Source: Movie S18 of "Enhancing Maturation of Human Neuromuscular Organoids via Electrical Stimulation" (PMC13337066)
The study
The authors grow three-dimensional neuromuscular organoids (NMOs), containing spinal cord neurons and skeletal muscle, from human induced pluripotent stem cells. They train some with repeated low-frequency electrical pulses and compare these with organoids that are never paced.

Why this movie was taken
It is the non-paced control in a second genetic background, the KOLF2.1J (KOLF) line, at day 60, for comparison with a chronically stimulated KOLF organoid. No pulses or drug are applied during recording. It is a single greyscale transmitted-light view without a fluorescent marker. According to the methods, one organoid is held in a minimal volume of medium at 37°C on a confocal microscope (10x objective, 4.5x zoom), and an outer edge is filmed so that the organoid fills about half the frame. The dark side is the organoid and the bright side is the medium. Original recordings last 10 min at about 0.096 s per frame; how much of that this file covers, and its playback speed, are not stated, and no clock is printed. Scale bar 50 µm.

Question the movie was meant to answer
Does the border of an unstimulated organoid move on its own, and if so how far, how often and in what pattern?

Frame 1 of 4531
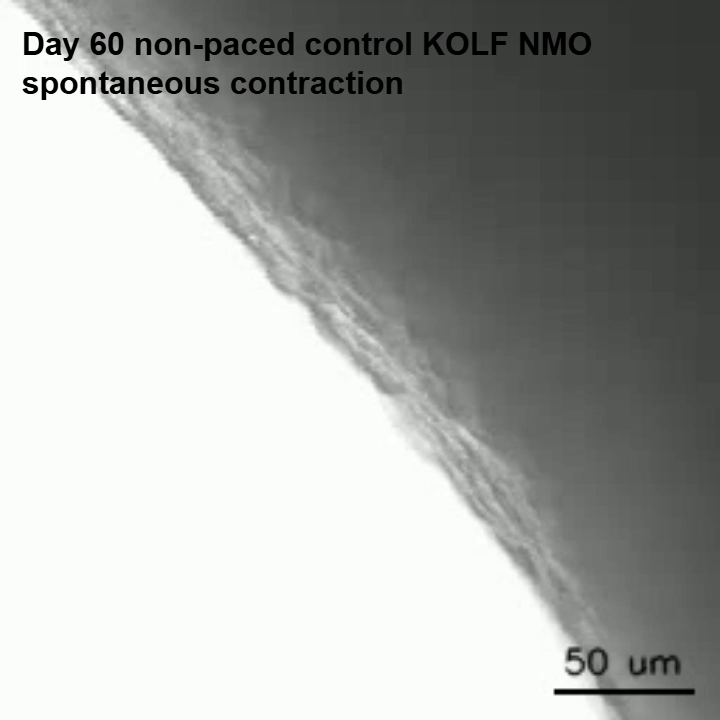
A neuromuscular organoid at day 60 combines human spinal cord neurons with skeletal muscle, both derived here from KOLF2.1J stem cells. In such tissue, motor neurons release acetylcholine onto muscle fibres; the fibres depolarise, release calcium from the sarcoplasmic reticulum and shorten by actin–myosin sliding. Earlier NMOs developed nerve-controlled contractions that curare blocked (reviewed in PMC8782584), though immature myotubes can also fire without a nerve. With no pulses or drug, any twitch here must arise within the organoid, and the border serves as the readout: fibres shortening beneath or along it should tug it quickly and then let it relax. Border motion alone cannot separate nerve-driven from muscle-driven activity.

The organoid's interior is too thick to pass much light, so only a rim roughly 20–30 µm deep shows structure. There, elongated strands run in parallel along the margin, probably aligned cells with extracellular matrix; some could be myotubes, but no striations are resolved and no marker identifies them. The surface is continuous and gently curved, with small bumps and one paler, thinner patch, and shows no obvious blebbing or shedding. One frame cannot say whether the muscle is resting or contracted, so this border position is only a provisional reference.

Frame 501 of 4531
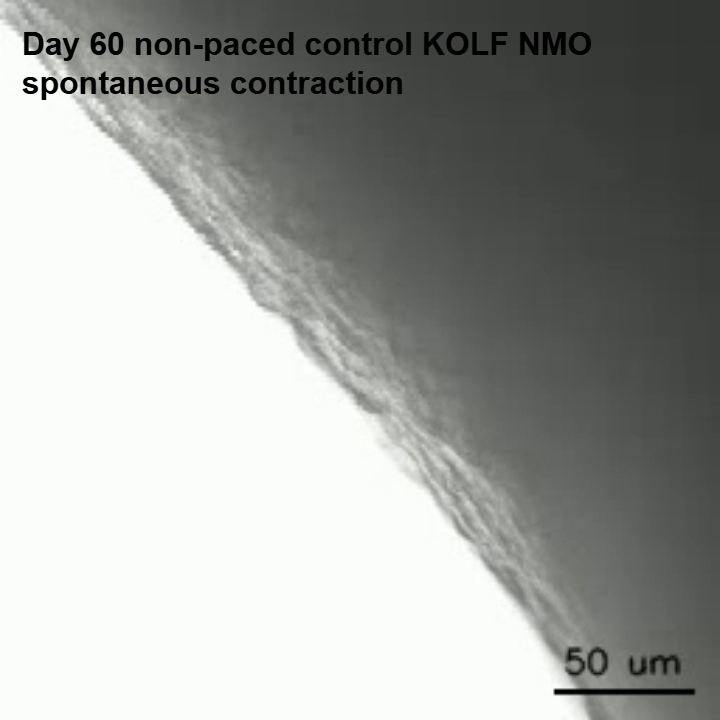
The organoid's border moved roughly 9 µm toward the medium, but slowly and in one direction, which does not fit a muscle twitch. A twitch should tug the edge and let it spring back. Here the bump, the notch below it and the parallel strands travel together with nearly the same spacing, so the rim is carried along with little sign of local shortening or buckling. The pace is even, close to 1.8 µm per 100 frames throughout. The likeliest cause is that the whole organoid is rolling, settling or spreading in its shallow medium. Slow swelling could also push the edge outward, and this view cannot exclude it; relaxation of deeper muscle tone fits less well, because it should slow down with time.

No pull-and-recoil cycle interrupts this creep when the border is followed about every 0.8 s, taking frames as original. The muscle is therefore quiet at this edge for the first 48 s or so, apart from twitches too brief or too small to displace it for that long. Since the baseline itself drifts, the first border position is not a fixed resting reference; any twitch must be judged as a quick departure from this trend.

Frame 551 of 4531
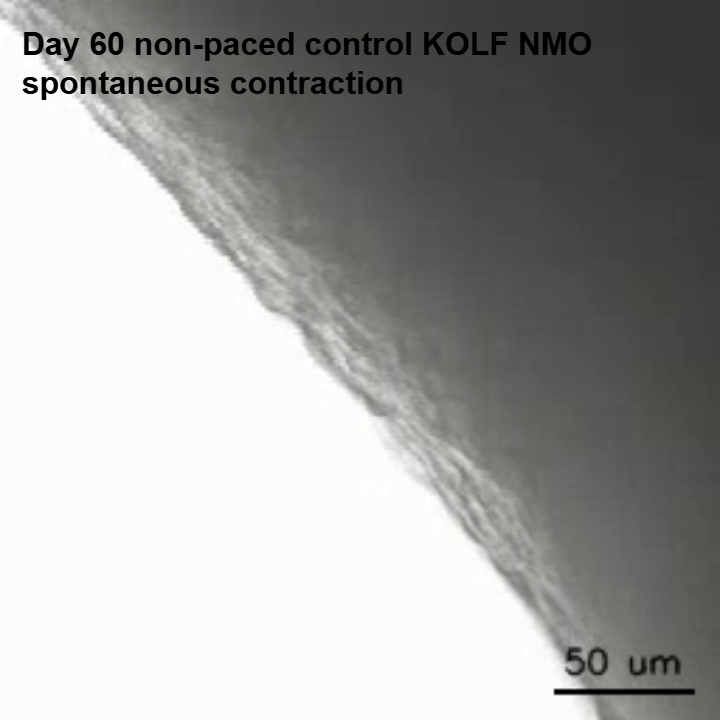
The organoid now probably makes a spontaneous contraction. Its border is still creeping outward at frame 505, then is pulled quickly into the tissue side and sideways along the margin, in about equal measure, most of the way by 513 and furthest near 520, by roughly 10 µm in total. It then slides back more slowly and has not fully returned by 551, still about 3 µm short. If these are original frames at 0.096 s, the pull takes about 1.5 s or less, half of it is undone in about 2 s, and recovery continues beyond 3 s. Such a fast pull and slow release fits muscle shortening followed by calcium reuptake and elastic recoil.

The bump, notch and surface strands keep nearly the same spacing, but the margin is drawn in further on the pale-patch side (about 9 µm) than on the bump side (about 6 µm), so the rim also tilts by about one degree. The force therefore probably comes from fibres deeper or elsewhere, pulling harder on one side or turning the organoid slightly, with the visible rim carried passively. A brief jolt of the whole organoid is less likely but not excluded, and the trigger, nerve or muscle, remains unknown.

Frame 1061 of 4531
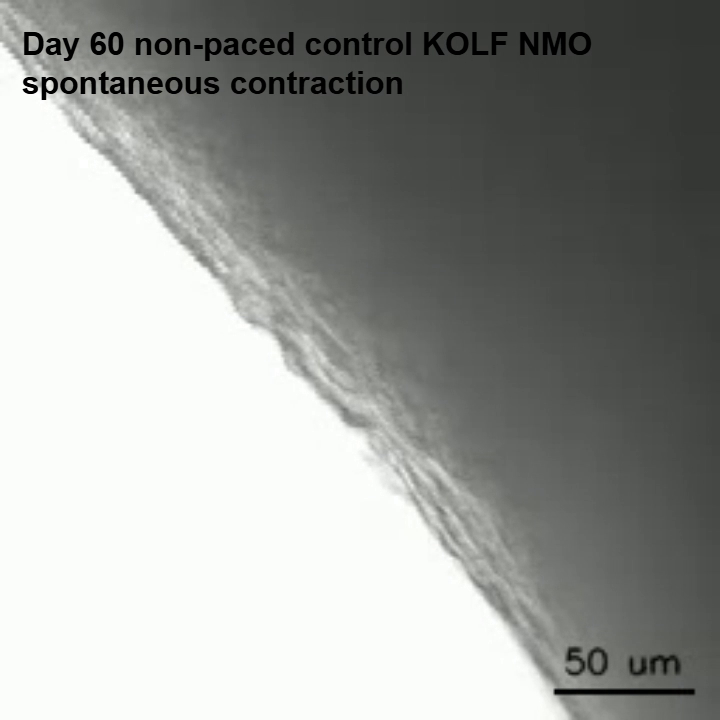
The organoid seems to finish recovering from the earlier pull and then keeps creeping outward, which relaxing muscle alone does not easily explain. The border moves about 9 µm toward the medium. The shift is somewhat quicker up to frame 636, about 3 µm, which fits the last elastic recoil; after that it is slow and one-directional. It ends about 7 µm beyond its position just before the contraction. Bump, notch and strands keep their spacing, so the rim is still carried without visible local shortening.

The renewed creep starts about as fast as in the first 500 frames and slows to roughly 1.2 µm per 100 frames by the end. Because it carries the border well past its earlier position, continuous rolling, settling or swelling explains it better than recoil after a contraction, although slow loss of muscle tone remains possible.

No second pull interrupts the creep when it is followed about every 0.8 s, at the original rate. A contraction like the first would have been seen several times over, so the muscle is very probably quiet at this edge; only a much briefer twitch could have slipped through.

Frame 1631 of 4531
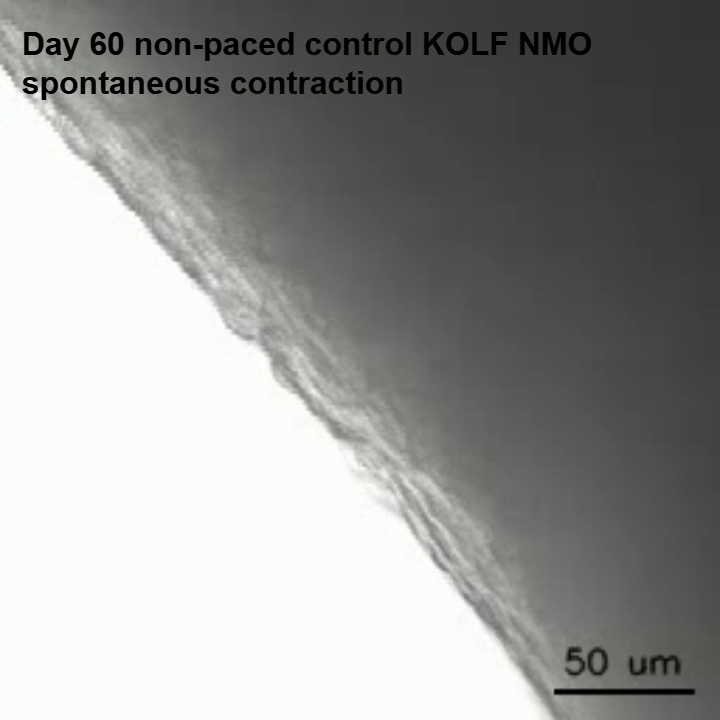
The organoid is still not seen to contract; it continues its slow creep toward the medium, by another 6 µm or so. The border advances steadily in one direction, with no pull and recoil. At about 1 µm per 100 frames the pace is lower than over the preceding stretch, so whatever drives the creep is probably easing.

The rim again travels nearly as one piece, but its profile changes subtly: the bump becomes rounder and more distinct, while the sharp step at the notch softens. A slow roll, bringing slightly different surface into profile, could explain both the movement and this change. That mildly favours rolling or settling over uniform swelling or fading muscle tone, although local tissue deformation or a focus shift could look similar.

Followed about every 0.8 s at the original rate, the border shows no quick departure, so a contraction resembling the earlier one did not occur here. The silence since that pull already exceeds 1,100 frames, close to 107 s, so firing is rare, but a single event gives no frequency.

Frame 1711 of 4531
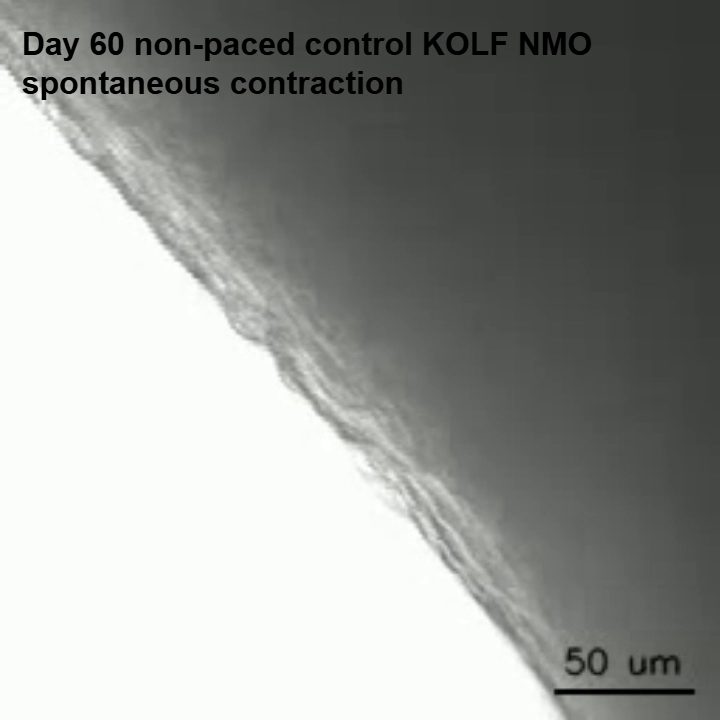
The organoid has probably begun a second spontaneous contraction. Its border creeps slightly outward until about frame 1705, then by 1711 it has shifted roughly 2–3 µm into the tissue side and along the margin. If these are original frames, that takes less than a second, far too fast for the creep. The direction matches the first pull, as expected if the same deeper group of fibres shortens again and drags the rim; a repeated jolt of the whole organoid is less likely. The surface strands and the rounded bump again move together and keep their shape.

No release is visible yet, so recoil still has to confirm a contraction, and the full amplitude is unknown. The two pulls lie nearly 1,200 frames apart, or almost 2 min at the original frame rate, and no other pull lasting a second or more falls between them. That suggests rare firing.

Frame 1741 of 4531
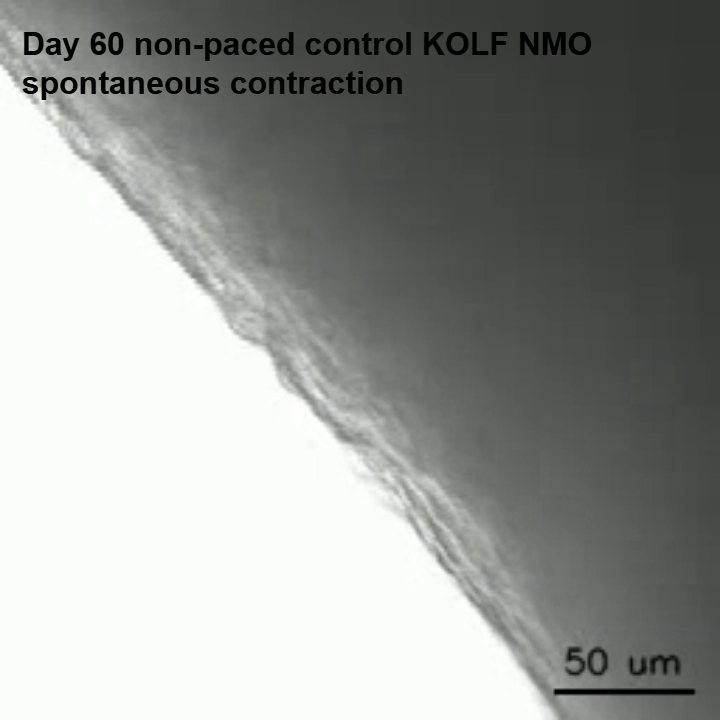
The organoid now shows the release phase that was missing, so a second spontaneous contraction is well supported. The pull continues past frame 1711, and the border is furthest into the tissue side near 1721, another 2–3 µm or so. That makes the total about 5 µm, roughly half the first. The border then slides back toward the medium, to about its 1711 position by 1741, recovering nearly 3 µm, about half the pull, in some 2 s if these are original frames.

This repeats the first event's order and direction, and its pace: the pull takes about 1.5 s or less and half of it is undone in about 2 s, as before. Calcium is presumably being pumped back into the sarcoplasmic reticulum while stretched tissue recoils. A jolt now seems less likely, and the trigger remains unknown.

The strands again move together, with a slightly deeper pull on the pale-patch side as in the first event, so the rim is probably carried by deeper fibres.

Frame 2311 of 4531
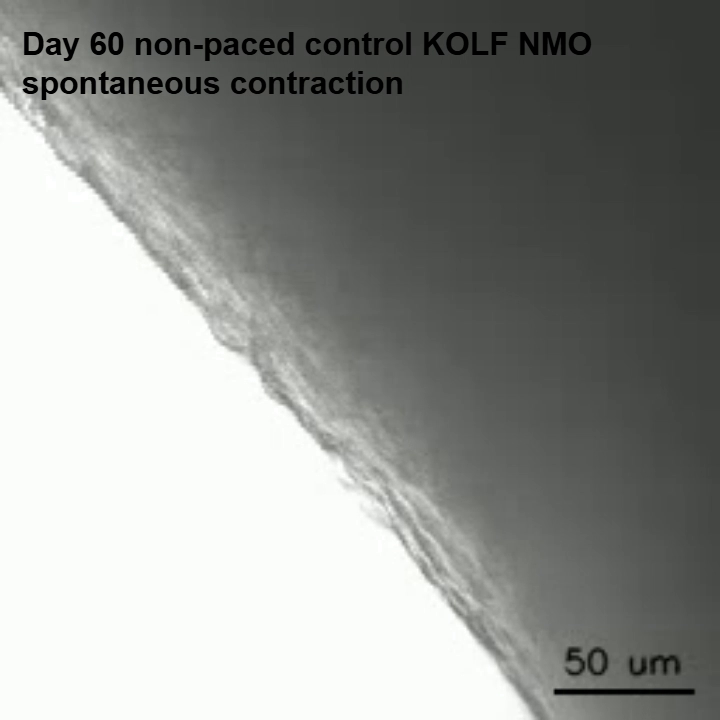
The organoid finishes relaxing from its second contraction and then returns to its slow outward creep. Its border advances about 6–7 µm toward the medium. The quickest part, roughly 2–3 µm, comes by frame 1836, which fits the recoil still outstanding at 1741. The remainder is gradual and leaves the rim some 5 µm past its position before the contraction. The muscle therefore seems to release its tension fully, so lasting contracture is unlikely, although the moving baseline blurs this.

The later creep averages a little under 1 µm per 100 frames, so its driver may still be easing. The bump now looks flatter and the pale patch below it shows finer, frayed strands; a slow roll could do this, as could a focus change.

No third pull appears when the border is followed about every 0.8 s at the original rate. Nearly a minute of quiet after the second peak fits rare firing; only a twitch much briefer than the first two could have been missed.

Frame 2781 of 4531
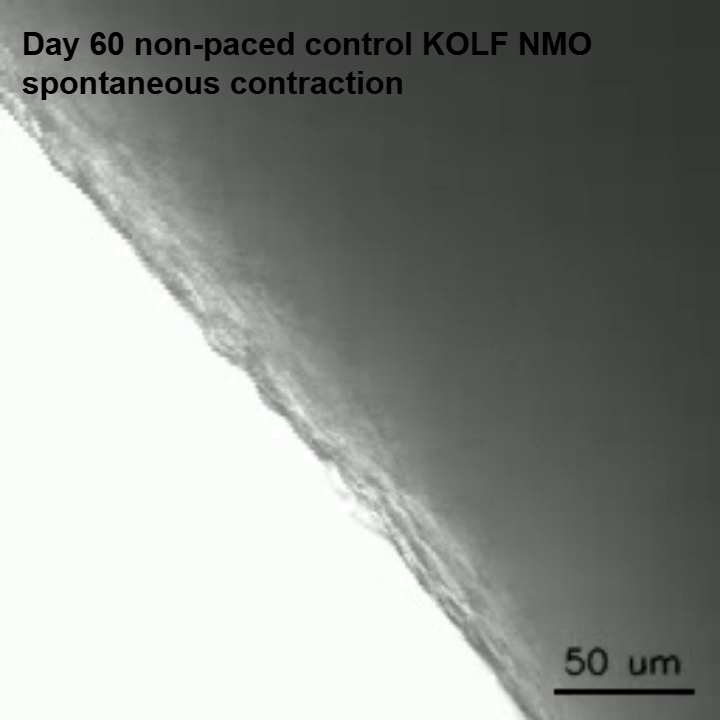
The organoid's muscle stays quiet as far as can be seen, and the border keeps creeping toward the medium, by roughly 3 µm. It advances in small steps with no pull and recoil, and the bump, notch and strands keep their spacing. At about 0.7 µm per 100 frames, the creep is slower than in the preceding stretch. It still fits settling or rolling better than fibre shortening.

The bump shows a rounder outline again, like that of a cell or small cell cluster. Because its appearance has gone back and forth, these profile changes are weaker evidence for a steady roll than I suggested; focus may contribute.

Some 1,060 frames have passed since the second peak, about 100 s if these are original frames, still short of the roughly 1,200 between the first two. Continued quiet is compatible with rare firing, but two events cannot establish a rhythm. A contraction like those two would have shown on a border followed about every 0.8 s.

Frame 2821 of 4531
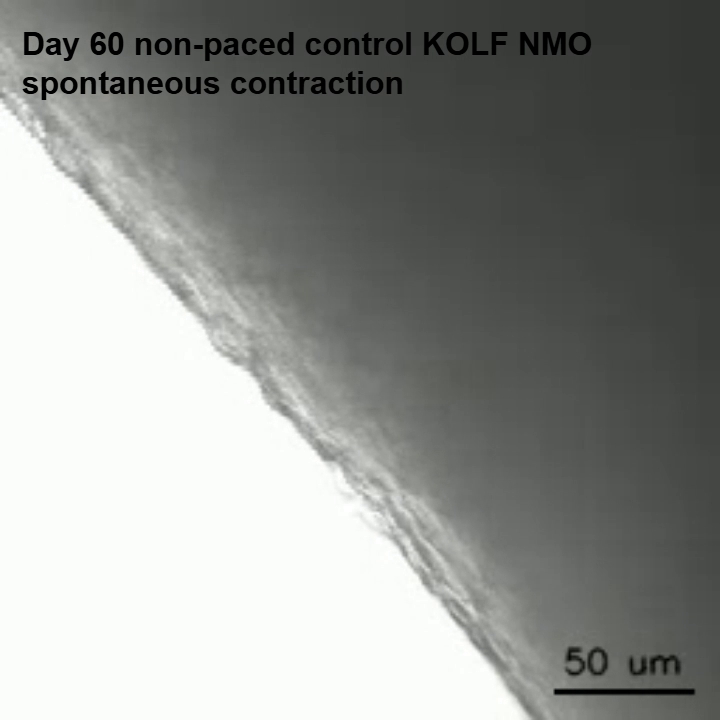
The organoid most likely contracts spontaneously for a third time, somewhat more weakly than before. Its border is still creeping outward at frame 2785; by 2793 it has been pulled into the tissue side and along the margin by nearly 4 µm, and it is furthest near 2801, a little over 4 µm away. It then slides back, and by 2821 only about 1–1.5 µm remains. If these are original frames, the pull takes about 1.5 s or less and most of the return about 2 s, again consistent with muscle shortening followed by relaxation and elastic recoil.

The direction matches the earlier pulls. The bump, notch and strands again move together, with the deeper pull again on the pale-patch side, so the same deeper fibres are probably acting on the rim. The amplitudes fall from about 10 to 5 to 4 µm, perhaps because fewer fibres are recruited.

Peaks are now roughly 1,200 and 1,080 frames apart, or nearly 2 min, with no other comparable pull between them. This suggests rare, fairly regular firing, though two intervals are little evidence, and the trigger remains unknown.

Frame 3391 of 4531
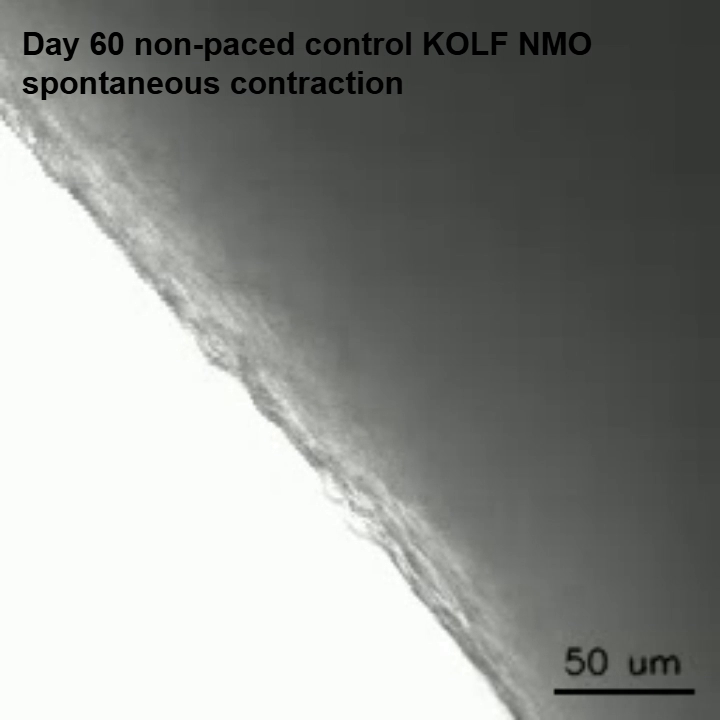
The organoid completes its recovery from the third contraction and resumes the slow outward creep, with no further contraction seen. Its border advances about 4 µm toward the medium. The quickest part, about 1 µm, comes by frame 2916 and covers the recoil still outstanding. The rim then gains about 3 µm over some 475 frames, about as slowly as before the contraction, and ends beyond its position before it. Like the earlier two, this contraction leaves no obvious lasting tension.

The strands and notch still move almost as one piece. At the pale patch, thin looped profiles become clearer against the medium. They probably belong to loose surface cells or matrix brought into view by a slight roll or focus change, not to muscle shortening.

About 590 frames have passed since the third peak, only half the earlier intervals, so this quiet is expected under rare firing but does not test its regularity. The border is free of quick departures when followed about every 0.8 s at the original rate, so the quiet itself is well supported.

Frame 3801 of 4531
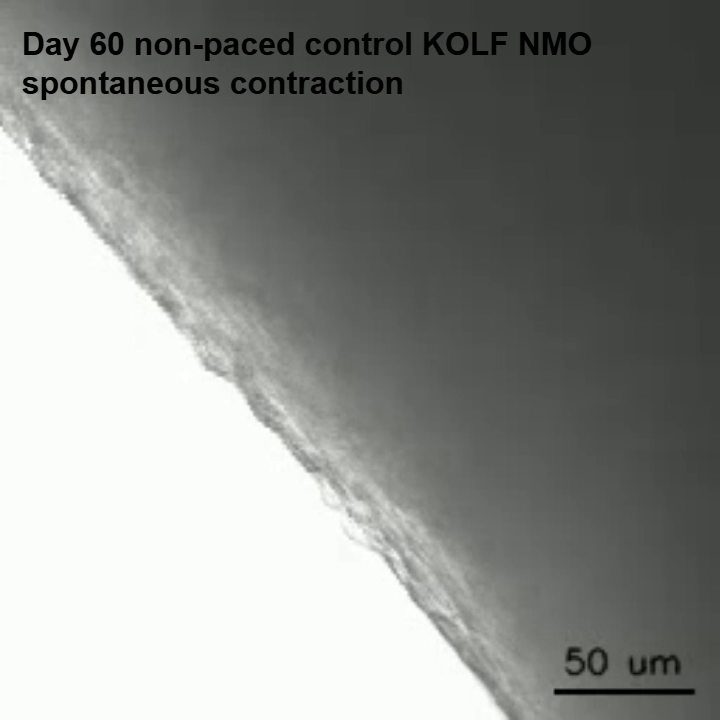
The organoid's muscle stays quiet as far as can be seen, while the border creeps another 2–3 µm or so toward the medium. The movement is small and gradual, with no pull and recoil. At roughly 0.6 µm per 100 frames, the creep is slightly slower than after the third contraction, as expected if the organoid is gradually settling or rolling to rest.

Bump, notch and strands keep their spacing, so no local shortening is evident. The thin looped profiles at the pale patch stay attached and stand out a little more against the medium, which again fits loose surface cells or matrix turning into profile, though focus could contribute.

About 1,000 frames have now passed since the third peak, close to the earlier intervals of roughly 1,080 and 1,200. If firing is fairly regular, another contraction is due within the next 200 frames or so; a clearly longer silence would weaken that idea. Even a pull half as large as the third would have stood out on a border followed about every 0.8 s, so the silence is probably real.

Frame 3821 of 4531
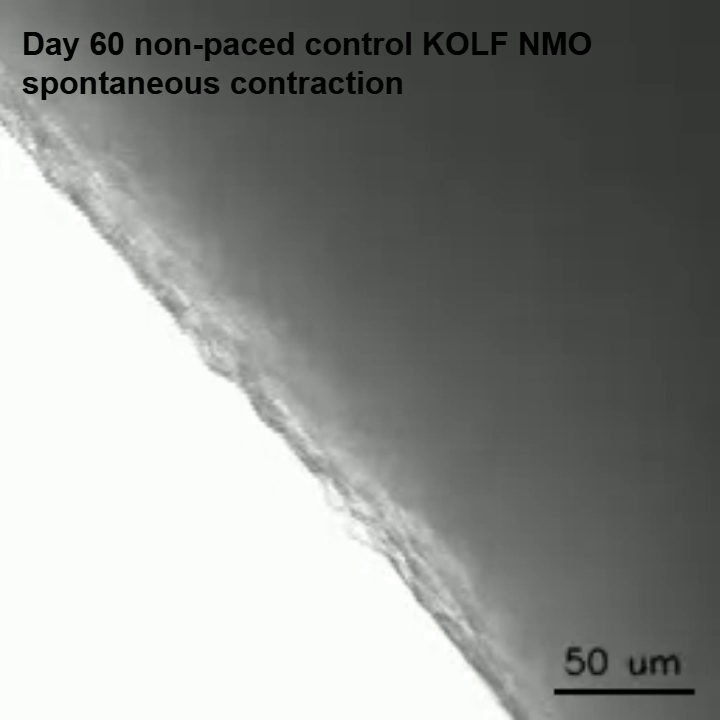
The organoid most likely contracts spontaneously for a fourth time, and somewhat more weakly than the third. By frame 3809 its border has been pulled a little over 3 µm into the tissue side and along the margin. It is still near that extreme around 3815, and by 3821 about 2 µm remains. If these are original frames, the pull takes less than a second and about half of it is undone within 1.5 s, as muscle shortening and elastic recoil would predict. Notch, loops and strands shift together, again slightly further on the pale-patch side, so the rim again seems carried by deeper fibres.

The contraction arrives about when regular firing predicted. Peaks are now roughly 1,200, 1,080 and 1,010 frames apart, a little under 2 min, which supports a slow rhythm, set by either a spinal circuit or pacemaking myotubes. The pulls shrink from about 10 to 5, 4 and 3 µm as intervals shorten. Fewer recruited fibres or incomplete recovery could explain this, but a slow roll could also change how much movement reaches this edge.

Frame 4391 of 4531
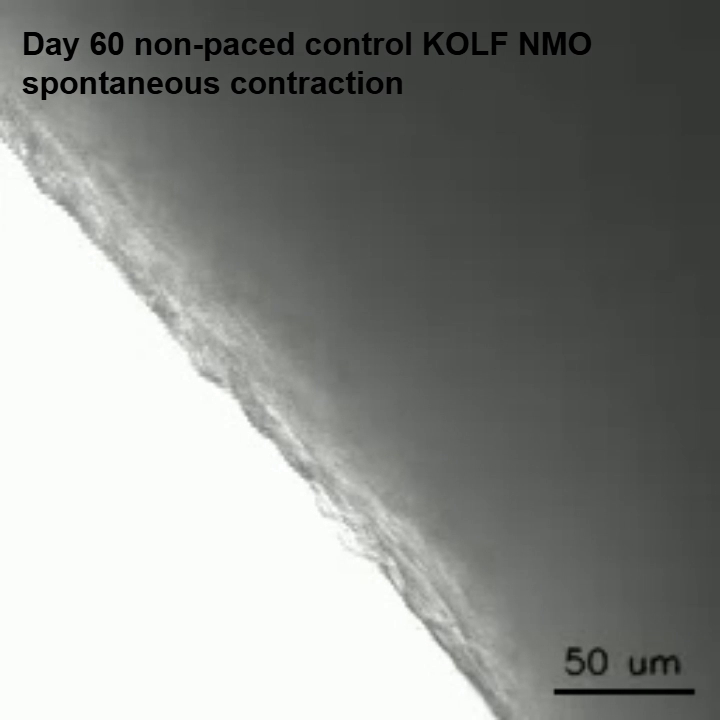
The organoid finishes relaxing from its fourth contraction and returns to slow creep, with no further contraction seen. Its border moves about 4 µm toward the medium, one way, with no pull and recoil. The first part includes the recoil still outstanding at 3821, which tails off over several seconds. From about frame 3900 the border gains about 3 µm, at close to 0.6 µm per 100 frames, much as before the contraction. Like the earlier ones, this contraction leaves no obvious lasting tension, and the passive settling or rolling I favour seems undisturbed by it.

Notch, strands and loose loops still travel together, so the visible rim shows no local shortening.

Nearly 600 frames have passed since the fourth peak, well short of the earlier intervals of roughly 1,010–1,200, so this quiet is expected. At that pace the next contraction would fall after the file ends, so the rhythm rests on three intervals. Followed about every 0.8 s at the original rate, the border shows no contraction like the four seen.

